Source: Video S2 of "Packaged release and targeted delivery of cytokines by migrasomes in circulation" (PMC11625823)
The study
The authors use live imaging in mice, cultured cells and blood fractionation to ask how monocytes handle and release inflammatory cytokines such as TNF-α and IL-6 after stimulation with lipopolysaccharide (LPS).

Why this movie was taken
It is part of the first, descriptive in vivo imaging of monocytes. A C57BL/6 mouse was given LPS (12 mg/kg, intraperitoneal); about 2 h later, fluorescent labels were injected into a vein and blood vessels at the surface of the exposed liver were filmed under anaesthesia by spinning disk microscopy. Two panels show the same field: top, TNF-α alone; bottom, merge. Yellow is an anti-TNF-α antibody (AF647), detecting membrane-bound TNF-α; cyan is an anti-CCR2 antibody (PE), marking monocytes and material derived from them; magenta is the lectin WGA (AF488), labelling blood vessels. Colours are display colours. There is no untreated control in this movie. Frames are 120 s apart, 0 to 20 min on the printed clock. Scale bar 10 µm.

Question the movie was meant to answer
Where is the TNF-α signal relative to the CCR2-labelled monocyte and the vessels, and does its distribution change over time?

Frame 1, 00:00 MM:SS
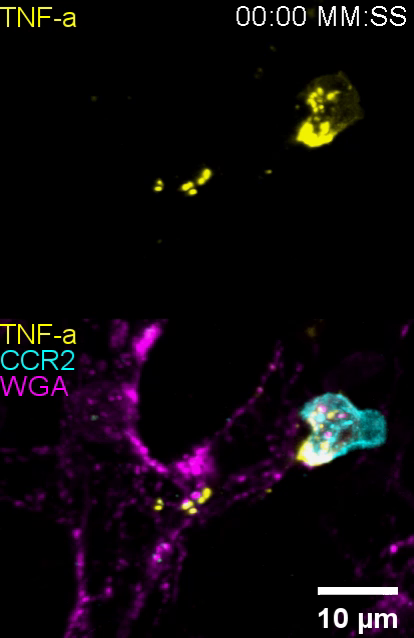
This is the microcirculation at the liver surface, about two hours after LPS entered the mouse. WGA outlines the sugar-coated walls of branching vessels, probably sinusoids, and a CCR2-positive monocyte lies beside or within one. In monocytes generally, LPS acts through TLR4 and NF-κB to induce TNF-α, which reaches the surface as a transmembrane precursor; the protease ADAM17 (TACE) then cuts much of it free (PMC6683172). The injected antibody should report membrane-bound TNF-α, so soluble cytokine would go largely unseen. The movie asks whether this membrane-bound pool stays on the monocyte or is redistributed.

The monocyte is already TNF-α-positive and strongly polarized: TNF-α is packed into a cap at the pole nearest the vessel branch. A second, more broken patch about half the cap's area lies some 4 µm away in the same half of the cell, while the opposite CCR2-rich lobe has almost none. That lobe could be a leading protrusion and the cap a trailing rear, but one frame gives no direction. Some puncta may be antibody that the cell has internalized.

TNF-α also sits away from the cell, in roughly 1 µm bodies clustered along the WGA-labelled wall 10–20 µm away, with little obvious CCR2. They could be material left earlier by this monocyte, fragments from another cell, or antibody aggregates; their origin was not filmed.

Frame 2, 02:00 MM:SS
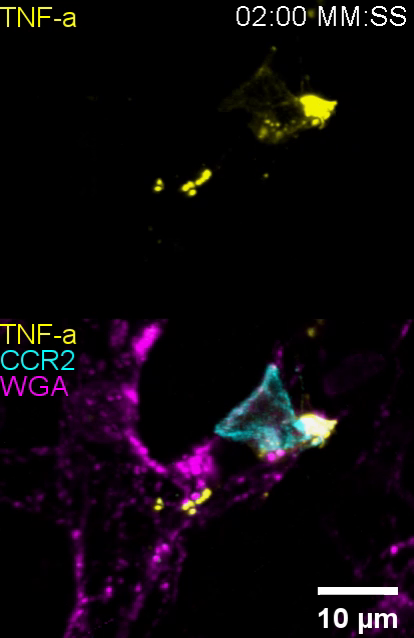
The monocyte has turned and crawled toward the vessel branch, and its TNF-α cap is now at the rear. Over two minutes the cell withdrew its rounded CCR2-rich lobe and spread a broad, angular sheet the other way, its tip advancing about 10 µm. The sheet is probably an actin-driven lamella, and it carries little TNF-α. That lobe was therefore not a lasting front, as I had suggested it might be.

The cap itself shifted only 3–4 µm, so the body largely moved past it. It may be held by adhesion at a contracting uropod, or rearward cortical flow may have gathered antibody-bound TNF-α there; antibody crosslinking could exaggerate such capping. Faint TNF-α- and CCR2-bearing strands now extend from near the cap, resembling retraction fibres, but the cap remains attached and no release is visible.

The TNF-α bodies along the wall have not moved, so they are probably anchored rather than drifting in blood.

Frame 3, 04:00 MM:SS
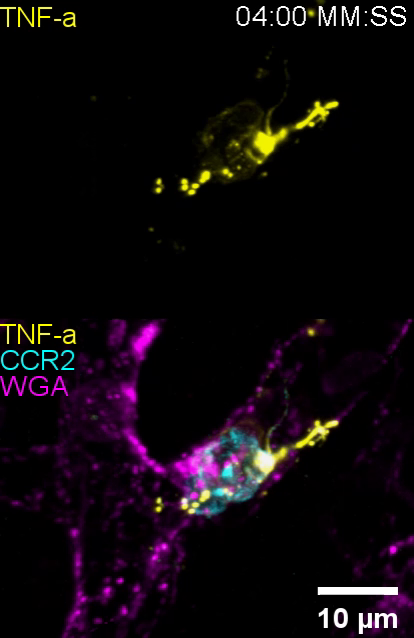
The monocyte is pulling its TNF-α-rich rear out into a tail as it crawls on, so part of this membrane pool is being left behind the cell. The body has rounded up and moved into the vessel branch, while the dense cap followed by about 7 µm. The far tip of the old cap stayed where it was, and a TNF-α-bright tether roughly 10 µm long now spans the distance, branched and beaded at its outer end. That fixed tip favours adhesion to the wall over cortical flow alone: the cell probably pulls against it by actomyosin contraction. The tether narrows midway, but detachment is not clear.

A thinner, curved strand with some CCR2 has also lengthened, strengthening the retraction-fibre reading. In other migrating cells, such fibres can bear vesicles called migrasomes; the beads could be early ones or fragmenting membrane.

The monocyte's front now overlaps the earlier TNF-α bodies, which remain near the wall with only slight rearrangement; uptake cannot be judged.

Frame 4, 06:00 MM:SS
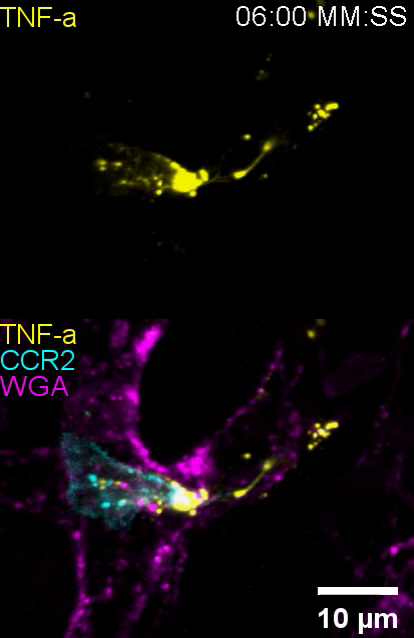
The monocyte has left a piece of its TNF-α-bearing membrane behind, the first separation this movie shows. The tether's outer end stayed where it was anchored and broke into a cluster of round, roughly 1 µm beads with little visible CCR2, now about 4 µm beyond the nearest tether segment. Continued pulling probably thinned the membrane until it beaded and pinched apart; a link too thin or out of focus to see cannot be excluded.

Nearer the cell, the tether has become two TNF-α-rich swellings joined by a thin bridge, still connected to the rear by a faint CCR2-bearing strand. The thinner, curved strand is no longer visible. This resembles retraction-fibre or migrasome formation, in which fibres break after the cell moves on and the vesicles stay attached (PMC5674152), but the markers do not prove it.

The cell has spread another broad, TNF-α-poor lamella, and its cap has jumped about 11 µm, so the rear has largely let go. Most of the TNF-α stays with that cap, which now overlaps the earlier wall bodies; pickup is unresolved. CCR2 and TNF-α puncta lying within the lamella may be endocytic vesicles.

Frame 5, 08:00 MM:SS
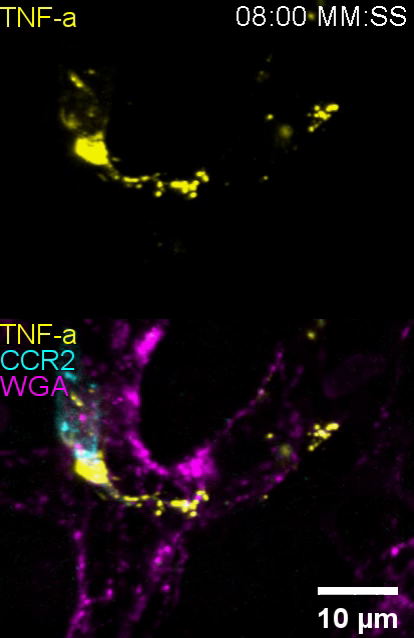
The monocyte has turned into the adjoining branch and drawn out a second TNF-α trail, so shedding from its rear looks repeated rather than a one-off. Its broad lamella has narrowed into a body aligned with the new path, and the cap has moved about 12 µm yet still holds most of the TNF-α. Behind it, a beaded trail of similar length to the first tether follows the route just taken. Only the part nearest the cell shows faint CCR2, and it still appears attached.

The beads at the trail's far end occupy the places of wall bodies seen before the cell arrived, so the monocyte did not sweep that material up. It probably added to it: the largest body now carries about twice the TNF-α signal it had before the cap passed over it, while the cluster on its side away from the cell has, if anything, dimmed. That local gain argues against focus or gain alone and favours newly drawn membrane left on top of older bodies.

The older tether has lost its link to the cell. Its two swellings and bridge are gone, leaving a dim round body about 3 µm farther away, perhaps membrane that recoiled on release; the rest may have retracted, washed off or left focus. The outermost bead cluster remains anchored.

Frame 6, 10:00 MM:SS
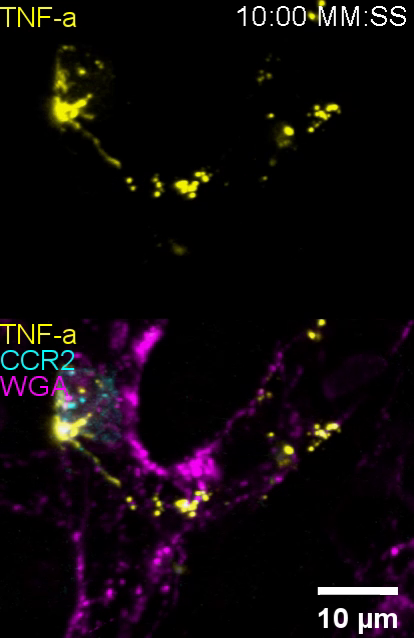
The monocyte's second trail has broken, leaving more TNF-α-bearing membrane behind. A bead pair now sits where the trail was continuous two minutes ago, with gaps on either side. The outer clusters have not moved, while the cap has travelled about 6 µm and trails an 8 µm tail with faint CCR2 that ends some 2 µm short of the pair. Tension on anchored membrane probably thinned the links until they pinched or retracted. The pair is likely newly deposited; the outer clusters may still include older material.

The body has broadened toward the vessel wall rather than extending along its path, so the rear has caught up with it. The cap has become smaller and fingered, with TNF-α also along one flank. This could be cortical remodelling or a change in orientation, and does not by itself measure how much was shed.

Several distant dim bodies sharpened or brightened together, suggesting a focus shift rather than new release; the older tether's missing remnants may likewise have left focus.

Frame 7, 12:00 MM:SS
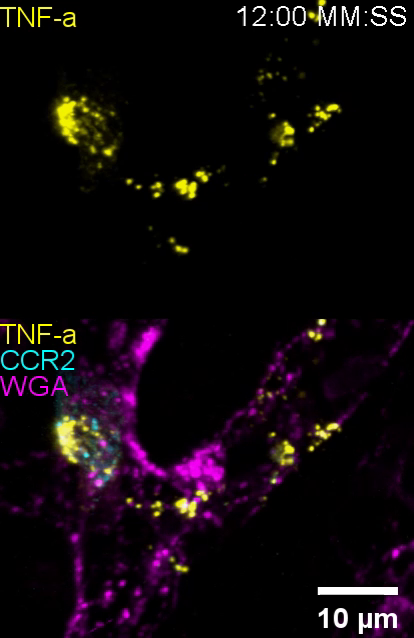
The monocyte has lost its rear-tail polarity and shifted back toward the trail it had been leaving. The centre of its body moved about 4 µm that way, and a tapering, TNF-α-poor CCR2 point now reaches into the area where the tail began. The compact, fingered TNF-α cap has meanwhile stayed nearly in place and spread into many puncta around a rounder body, densest on the flank away from the WGA-bright wall. The actomyosin-based rear probably relaxed as the cell repolarized. The puncta may be surface clusters or internalized antibody, and a different optical slice through the cell could exaggerate their spread.

The 8 µm tail has gone as a distinct strand, so the cell probably retracted or overran it. No separate bead marks its path outside the cell, although TNF-α puncta within the CCR2-labelled body lie over part of it, so a small deposit beneath the cell cannot be excluded yet. The detached bead pair and larger clusters remain, with one bead shifted slightly, so the earlier deposits persist without visible connection to the cell.

The distant dim bodies now resolve into puncta, and WGA in the vessel beside several of them has sharpened too, mainly supporting the earlier focus explanation; fragmentation remains possible.

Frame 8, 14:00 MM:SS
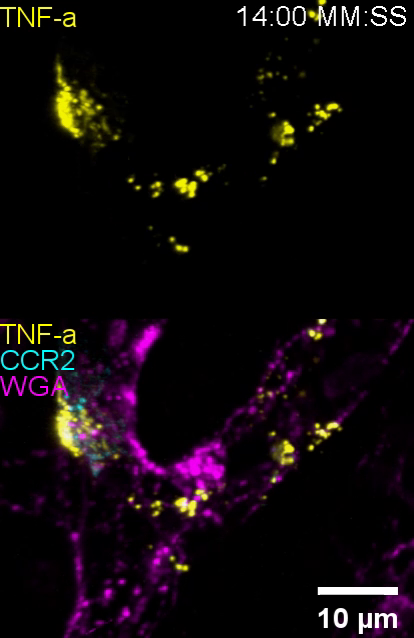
The monocyte is gathering TNF-α into a pole again, so the spread seen two minutes ago looks transient. A dense crescent about 7 µm long now lines the flank away from the WGA-bright wall. A new TNF-α-bright strand, roughly 4 µm long, extends from its end farthest from the old trail; it could be an early retraction fibre, but it remains attached. Cortical flow and contraction have probably re-concentrated the antibody-bound TNF-α, although cell rotation could also contribute.

The CCR2-bearing point still faces the trail but has drawn back by more than 1 µm, and a faint TNF-α-poor CCR2 lobe lies on the opposite side. The return toward the trail has therefore stalled: with weak protrusions both ways, the cell is reorganizing almost in place.

WGA puncta lie among the TNF-α puncta in the body and have changed position. They are probably lectin that the cell bound or internalized, which makes endocytosis of TNF-α antibody plausible without proving it.

The earlier deposits persist essentially unchanged, and no new release is visible while the cell is barely moving.

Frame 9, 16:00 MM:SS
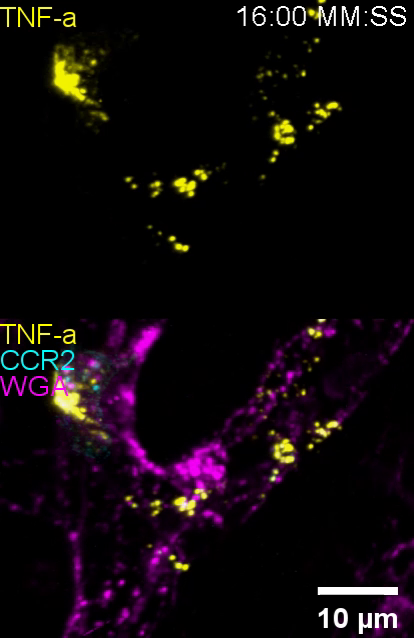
The monocyte is moving again, away from its old trail, and is carrying its TNF-α pool with it. The dense cap has shifted about 4 µm and condensed, while a broad, TNF-α-poor CCR2 lobe now fills the side facing away from the trail. The small CCR2-bearing point that faced the trail has gone, leaving a faint CCR2 patch with little TNF-α. The cell is probably repolarizing: the cap has moved into the area of the 4 µm strand, so that strand was probably not a retraction fibre.

Toward the trail, TNF-α now tapers into streaks about 5 µm long. They could be membrane drawn along the cortex by contraction, folds between the two lobes, or a new tail. CCR2 beyond them suggests they still lie on the cell, so this is not release.

The deposited beads hold their places although the cell has retreated, confirming independence from its movement. The distant round body now resolves into a ring of puncta, probably through focus.

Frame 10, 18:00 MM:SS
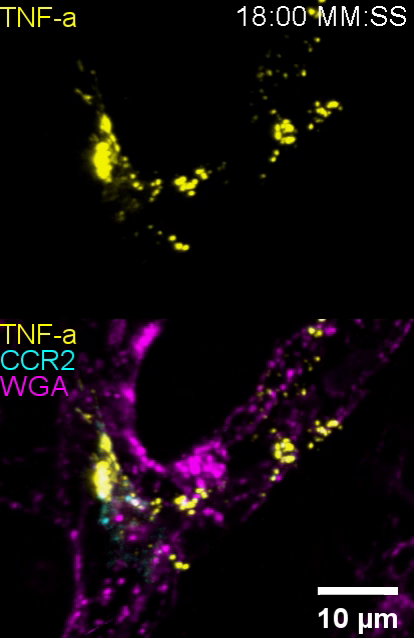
The monocyte has reversed and crawled back toward its old trail, taking its TNF-α cap along as the rear. The cap moved about 10–11 µm, and a thin, TNF-α-poor CCR2 lobe now spreads ahead of it among the earlier deposits. The 4 µm move away from the trail was therefore brief. The faint CCR2 patch that faced the trail at 16:00 was probably a competing front that has now won, and the opposite lobe has been withdrawn.

Behind the cap, the cell is drawing out a third tail. A TNF-α-rich swelling tapers into faint, forked strands reaching about 7 µm over ground the body has just left. Sparse CCR2 bridges part of the gap, so these look like retraction fibres under tension; release is not established.

The front now overlaps the nearest bead pair, where CCR2 and WGA signals coincide and the beads look slightly rearranged. The cell may be touching or engulfing them, or simply overlying them. The farther clusters remain in place.

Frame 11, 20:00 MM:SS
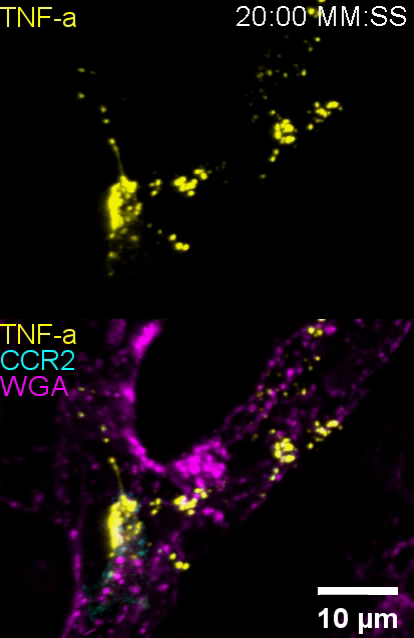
The monocyte has crawled about 6 µm farther and turned its third tail into another row of separate TNF-α beads, so deposition has resumed with movement. Its CCR2-bearing, TNF-α-poor front now reaches down the adjoining vessel segment, with the cap behind it. The forked strands have resolved into beads close to their former outer ends, reaching about 14 µm behind the cap. A thin strand of roughly 5 µm still joins the rear to the nearest bead, then gaps appear. Anchored membrane was probably stretched until it beaded and broke, although links too fine to see may remain. The large swelling has mostly gone, probably pulled back into the cap.

The bead pair that the front reached two minutes ago now lies beneath the TNF-α cap, so whether the cell has engulfed it, picked it up or merely crawled over it cannot be told. The clusters just beyond it hold their places with little change in TNF-α, so there is no general clearance of the older deposits.

Across the movie, most TNF-α appears to stay with the mobile cap, while stationary, CCR2-poor beads persist along parts of its route. Migrasomes fit this behaviour, but their identity and whether their TNF-α is active remain untested here.

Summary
LPS-stimulated monocytes make TNF-α as a transmembrane precursor, as known from other work. Here, at the liver surface, one monocyte carries membrane-bound TNF-α mostly as a dense cap. At 00:00 TNF-α bodies already lie along the WGA-labelled wall. By 02:00 the cell has spread a TNF-α-poor front and the cap has become its rear. At 04:00 anchored membrane stretches into a tether; by 06:00 its outer end is a separate bead cluster, which then stays put to 20:00. A second trail forms at 08:00 and breaks by 10:00. The cell then wavers, shifting about 4 µm back toward the trail by 12:00 and about 4 µm away from it by 16:00, while its cap disperses (12:00), re-forms (14:00) and condenses (16:00). By 18:00 it has reversed again, drawing out a third tail that is beaded by 20:00. Adhesion at the rear and actomyosin pulling probably drive this fragmentation.

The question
The movie answers this partly. It clearly shows that membrane-bound TNF-α is polarized within the CCR2-positive monocyte, usually toward its rear, and also occurs away from it beside the vessel walls. The distribution changes: the rear draws out TNF-α-rich tails (04:00, 08:00, 18:00), and separate beads remain (06:00, 10:00, 20:00). The outermost cluster is the strongest case for deposition. The central clusters began as bodies present at 00:00, but the largest gained: its TNF-α signal roughly doubled between 04:00 and 08:00, as the cap crossed it, and stayed high to 20:00 while its neighbour did not brighten. It is probably part older material, part new deposit. Several distant bodies brightened together from 10:00 to 16:00 far from the cell, most likely through focus, and should not be counted as release. The bead pair deposited around 10:00 is hidden under the cap at 20:00, so its fate is open. One cell, one optical view and no control leave the LPS dependence, amount, identity and activity of deposited TNF-α, and its position inside or outside the vessel, unresolved.

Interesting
First, the TNF-α cap disperses and re-forms as the monocyte changes direction. Polarity may sort TNF-α-bearing membrane to the rear; I am fairly confident of the pattern, not the cause. Antibody crosslinking could produce it. Monovalent Fab labelling or tagged TNF-α, with and without myosin II inhibition, would test this.

Second, the edges of deposited beads show almost no CCR2 even at 06:00, when the cell body is still clearly labelled; their saturated cores cannot be judged. Tails may select TNF-α over CCR2, but this is not a general rule: in Video S1 of the same study, with the same CCR2 label, a liver monocyte leaves CCR2-bright bodies behind. Label loss or differences between cells are strong alternatives; confidence is low. Unsaturated two-colour imaging, or flow cytometry of isolated vesicles with TSPAN4 as a migrasome marker, could decide.

Third, the monocyte's CCR2 signal fades from the start: its mean is about half by 06:00 and a quarter by 12:00, then nearly level, while TNF-α and WGA stay bright. What remains looks more punctate. Fading is clear, but PE bleaching, defocus or thinning of the cell could explain it as well as receptor internalization. Varying the light dose, imaging z-stacks and acid-stripping surface antibody would distinguish these.

